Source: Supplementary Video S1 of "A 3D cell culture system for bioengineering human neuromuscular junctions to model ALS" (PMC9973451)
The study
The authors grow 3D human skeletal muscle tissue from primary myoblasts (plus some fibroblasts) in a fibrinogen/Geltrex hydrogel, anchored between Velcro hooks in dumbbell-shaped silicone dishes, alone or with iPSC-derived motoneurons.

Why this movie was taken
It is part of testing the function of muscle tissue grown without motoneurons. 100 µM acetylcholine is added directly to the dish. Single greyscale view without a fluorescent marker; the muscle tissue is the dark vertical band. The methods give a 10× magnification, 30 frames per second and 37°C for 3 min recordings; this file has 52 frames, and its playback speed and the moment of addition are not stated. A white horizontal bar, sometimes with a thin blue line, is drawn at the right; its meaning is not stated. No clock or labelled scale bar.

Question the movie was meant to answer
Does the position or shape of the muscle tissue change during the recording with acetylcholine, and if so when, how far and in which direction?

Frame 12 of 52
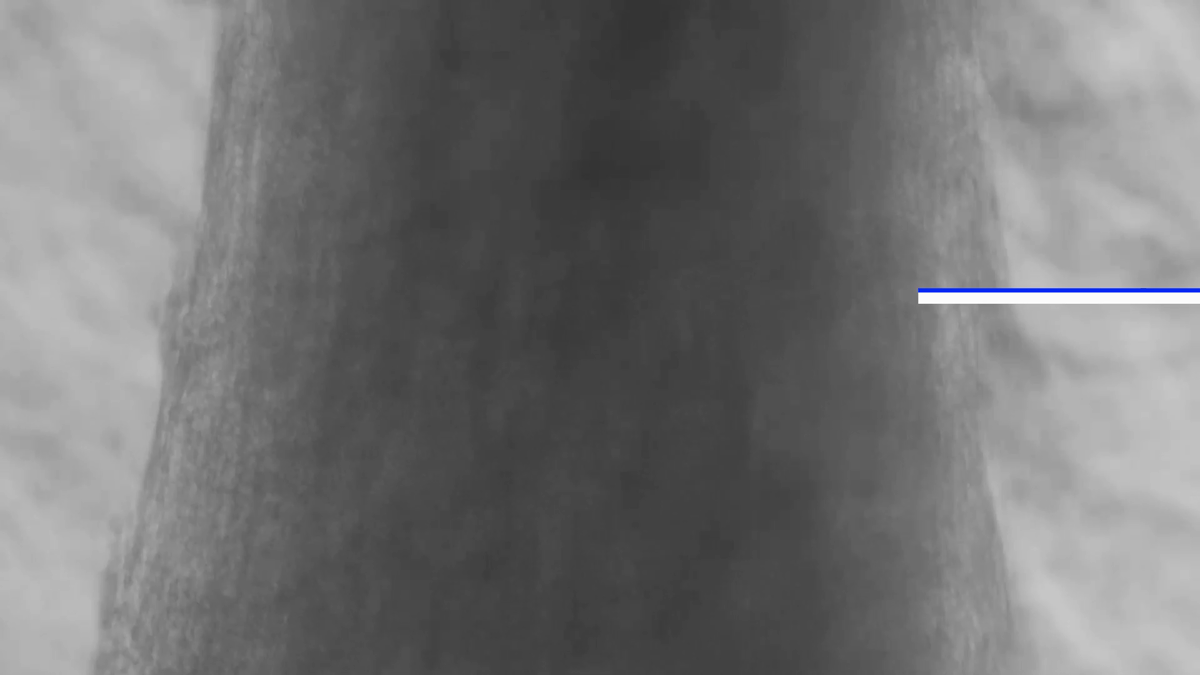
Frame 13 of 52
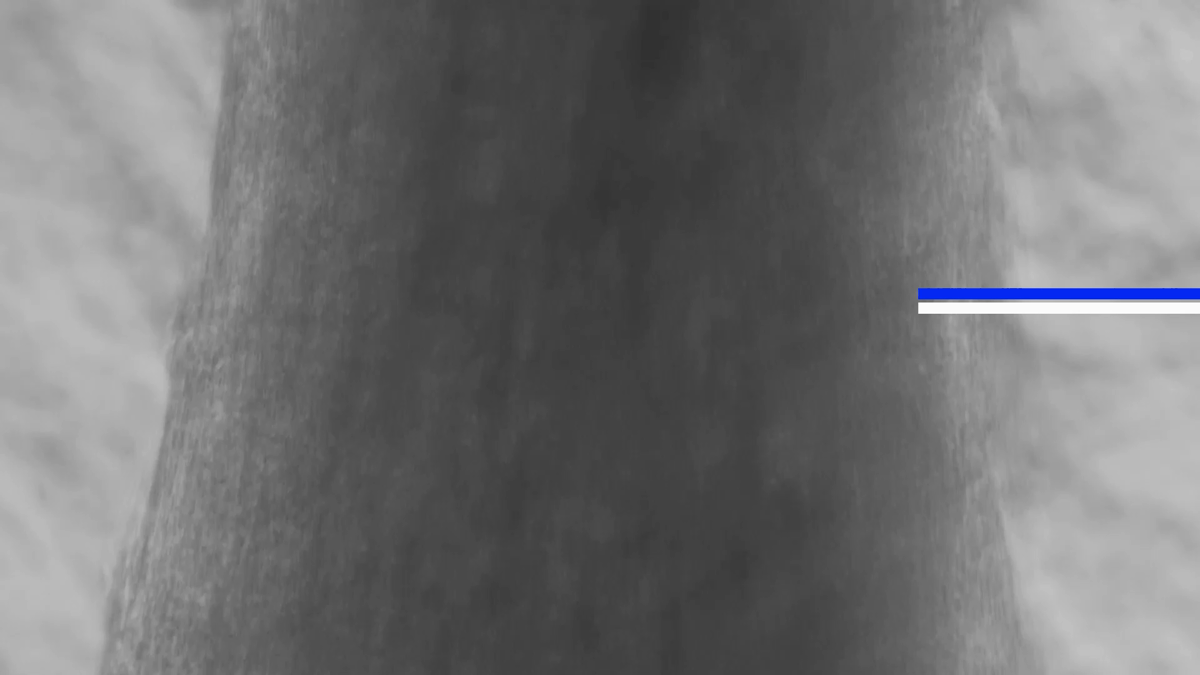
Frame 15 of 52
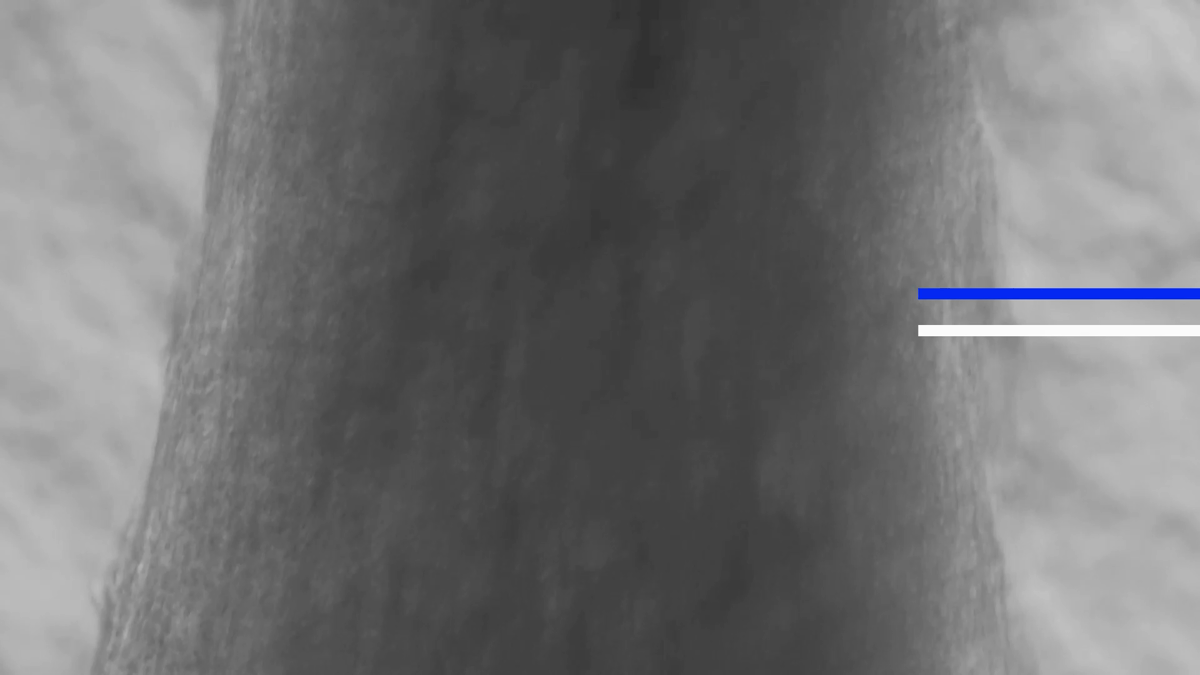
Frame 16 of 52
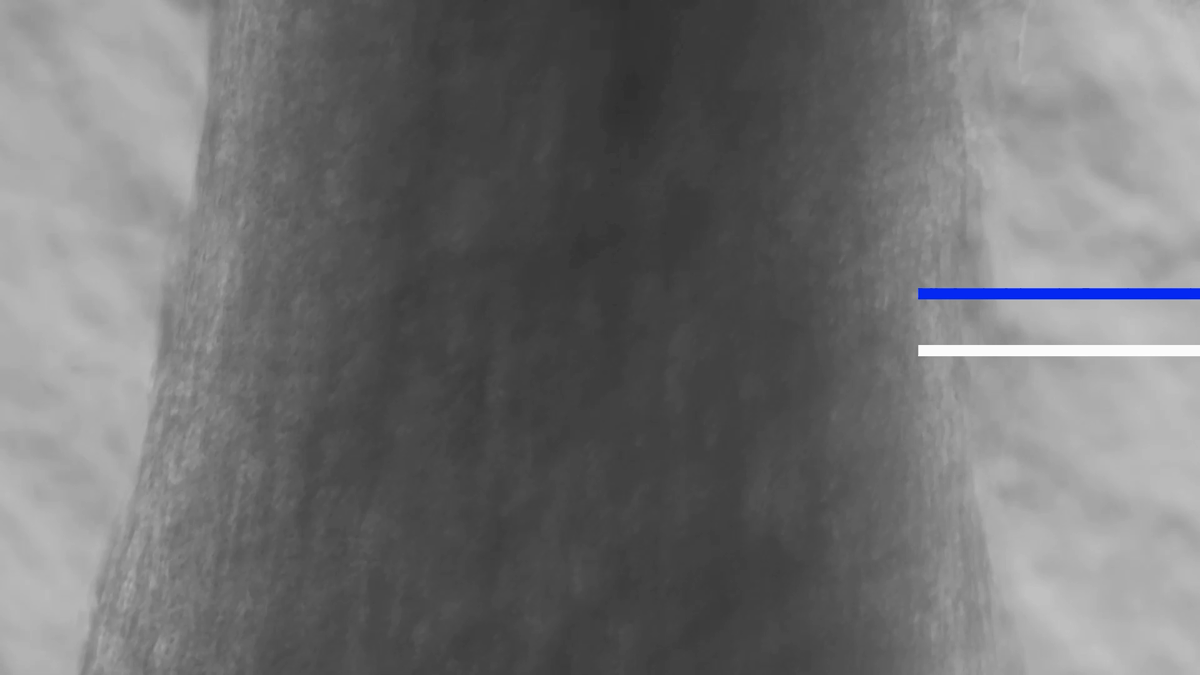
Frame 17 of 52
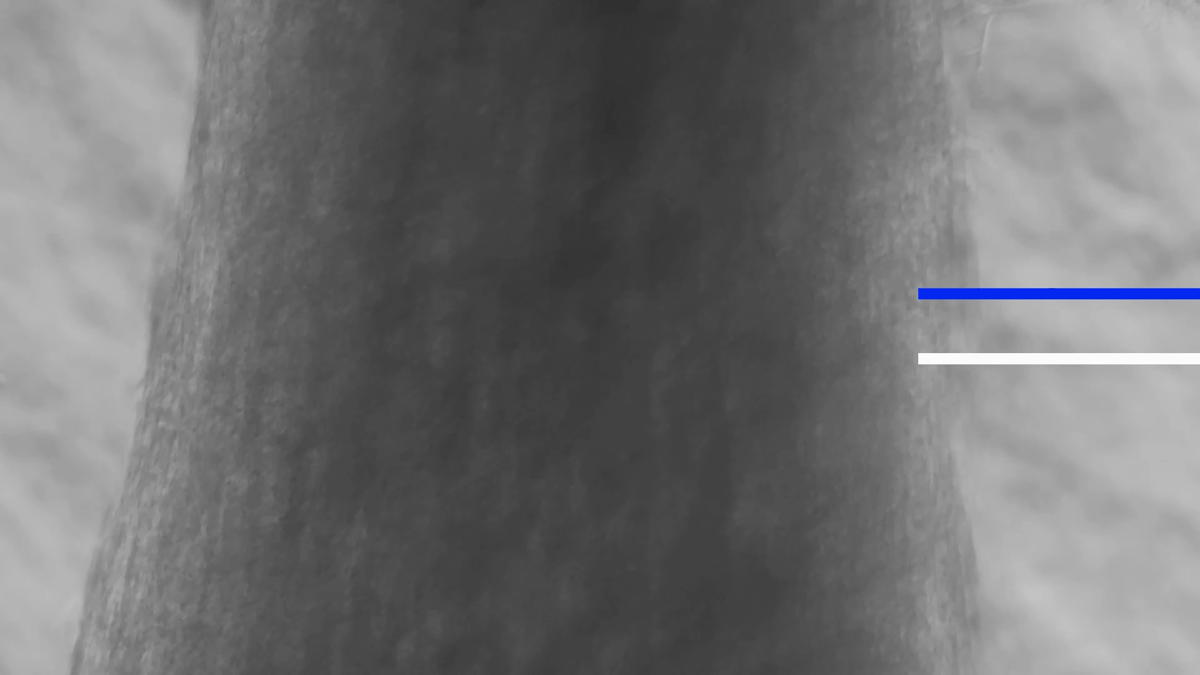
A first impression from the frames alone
The drawn displacement bar misses part of the early slide and then reports a nearly complete recovery that the tissue does not make. At the peak the bar is separated from its reference line by roughly 9% of the band's width, whereas tissue landmarks have moved about 15%. At the end the bar lies almost on its reference, yet landmarks remain 6-7% displaced. The mismatch is therefore about the same at the peak and at the end: it builds up during the fast, blurred early steps, and the bar follows the return fairly well. If the bar is the output of a motion tracker, a lost or slipped template would understate the amplitude and make an incomplete return look complete. That would change how muscle recovery is read. The bar could instead follow another region that really did return.

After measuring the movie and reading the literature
Muscle movie's motion bar loses the muscle
In one movie of lab-grown human muscle contracting with acetylcholine, the drawn bar that seems to report movement shows about two thirds of the real slide and then an almost full return, while the muscle in view is still displaced by nearly half of its peak movement when the movie ends.

Acetylcholine makes this engineered muscle slide down the field and then creep back. The movie carries a white bar with a fixed blue reference that looks like a displacement gauge. I asked whether it agrees with the tissue. This is one contraction in one movie, and the authors' tracking code is not available, so the cause is untested.

What is seen: the bar moves 71 px by frames 21-22 and ends 2 px from its start. The tissue does not. With a search symmetric about zero, 70 of 72 patches put the muscle 40-62 px lower at frame 52, and none lay within 8 px of the bar's value; in reverse, 62 of 64 agreed and one lay near it. Background is within 1 px of its start. At the peak three whole-field trackings give 104-117 px; blur makes this less certain. The first reader's numbers hold.

The gap opens early: 17-23 px by frame 13, 37-39 by frame 18, 48-50 at the end. On the return tissue moves 0.87-0.93 px per bar pixel, so the bar also returns somewhat too far.

In Video2, where tissue creeps slowly, the bar agrees vertically within 2 px at 12 of 12 frames, though not as well sideways. That supports reading it as a motion trace. A lost template during the fast rise is the likeliest cause, about 65%. A tracker limited to ±15 px per frame resembled the bar (74 at peak, 10 at end), and wider searches recovered the tissue. But only one of five limits did so, its single starts were scattered, the bar itself takes two steps above 15 px, and it never follows the sideways motion. Hand tracing remains possible.

The Methods state tracing per second in ImageJ from the starting frame. All four figures were opened. None explains the bar. Fig. 1H shows a representative curve falling to about -60 µm, past its start. A lost early rise would do that, but nothing ties that curve to this movie.

That fast motion is underestimated and tracking errors carry forward is established in muscle and tendon ultrasound. What is left as new is this instance and its correction: the visible tissue has recovered only slightly more than half its displacement when the movie stops, and is still moving. Whether the remainder is unfinished relaxation, a slipped anchor or drift cannot be told. Raw video re-registered to frame 1, with the authors' region, would settle it. That acetylcholine triggers contraction is unaffected.

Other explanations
1. Bar drawn or traced by hand, or keyframed (about 20%). For: 'traced per second' in ImageJ fits manual tracing; no sideways motion in Video1. It would give the same false recovery.
2. Bar follows another structure that returned (about 8%). For: at least two positions per muscle were measured. Against: 0 of 72 forward patches match near +2. Structures out of view are untested.
3. Other or combined cause, such as different processing of bar and video (about 7%).
4. My registration is wrong through focus change: under 3% for the end, about 10% for the exact peak.
5. Stage drift: under 2%, background within 1 px at the end.
Separately, the cause of the real residual is open: unfinished relaxation, hook slip or tissue drift. The axial gradient is only about 1-2%, so most is rigid sliding. Tissue still moves about 1 px per frame at the end; an exponential fit levels off at 42-44 px but is model-dependent.

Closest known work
Nearest: PMC11784871 (opened), UltraTimTrack: small errors integrate to drift, and substantial motion between frames needs manual correction to avoid underestimated muscle length changes. Same principle; in vivo ultrasound.
PMC5399340 (opened): tendon ultrasound; optical flow underestimates large motion, template updating accumulates error.
PMC8947026 (opened): TimTrack; faster contraction needs higher frame rates, a manually tracked final image reduces drift.
PMC5805275 (opened): MUSCLEMOTION; fixed versus moving reference, no slipped template.
PMC6516829 (opened): parent 3D muscle method, tissue movement quantified, no such mismatch in passages read.
PMC9973451 (source, opened).
Left as new: only the measured mismatch in this one movie and the corrected tissue trace.

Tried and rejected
Stage drift: rejected. A returned region in view: rejected, 0 of 72 forward patches; 1 of 64 reverse patches did fall near the bar value. Single-patch tracking at the peak: too noisy, replaced by whole-field medians and a coarse template. First emulation scattered; a larger sweep returned no output; the final one fits at 1 of 5 limits. Video2 sideways: bar -11, tissue median -4 to -6, so agreement is claimed only vertically; the bar also stays at 0 while tissue creeps to -2. Matching Fig. 1H to this movie: correlation depends on the chosen start frame and can favour bar or tissue, so not claimed.

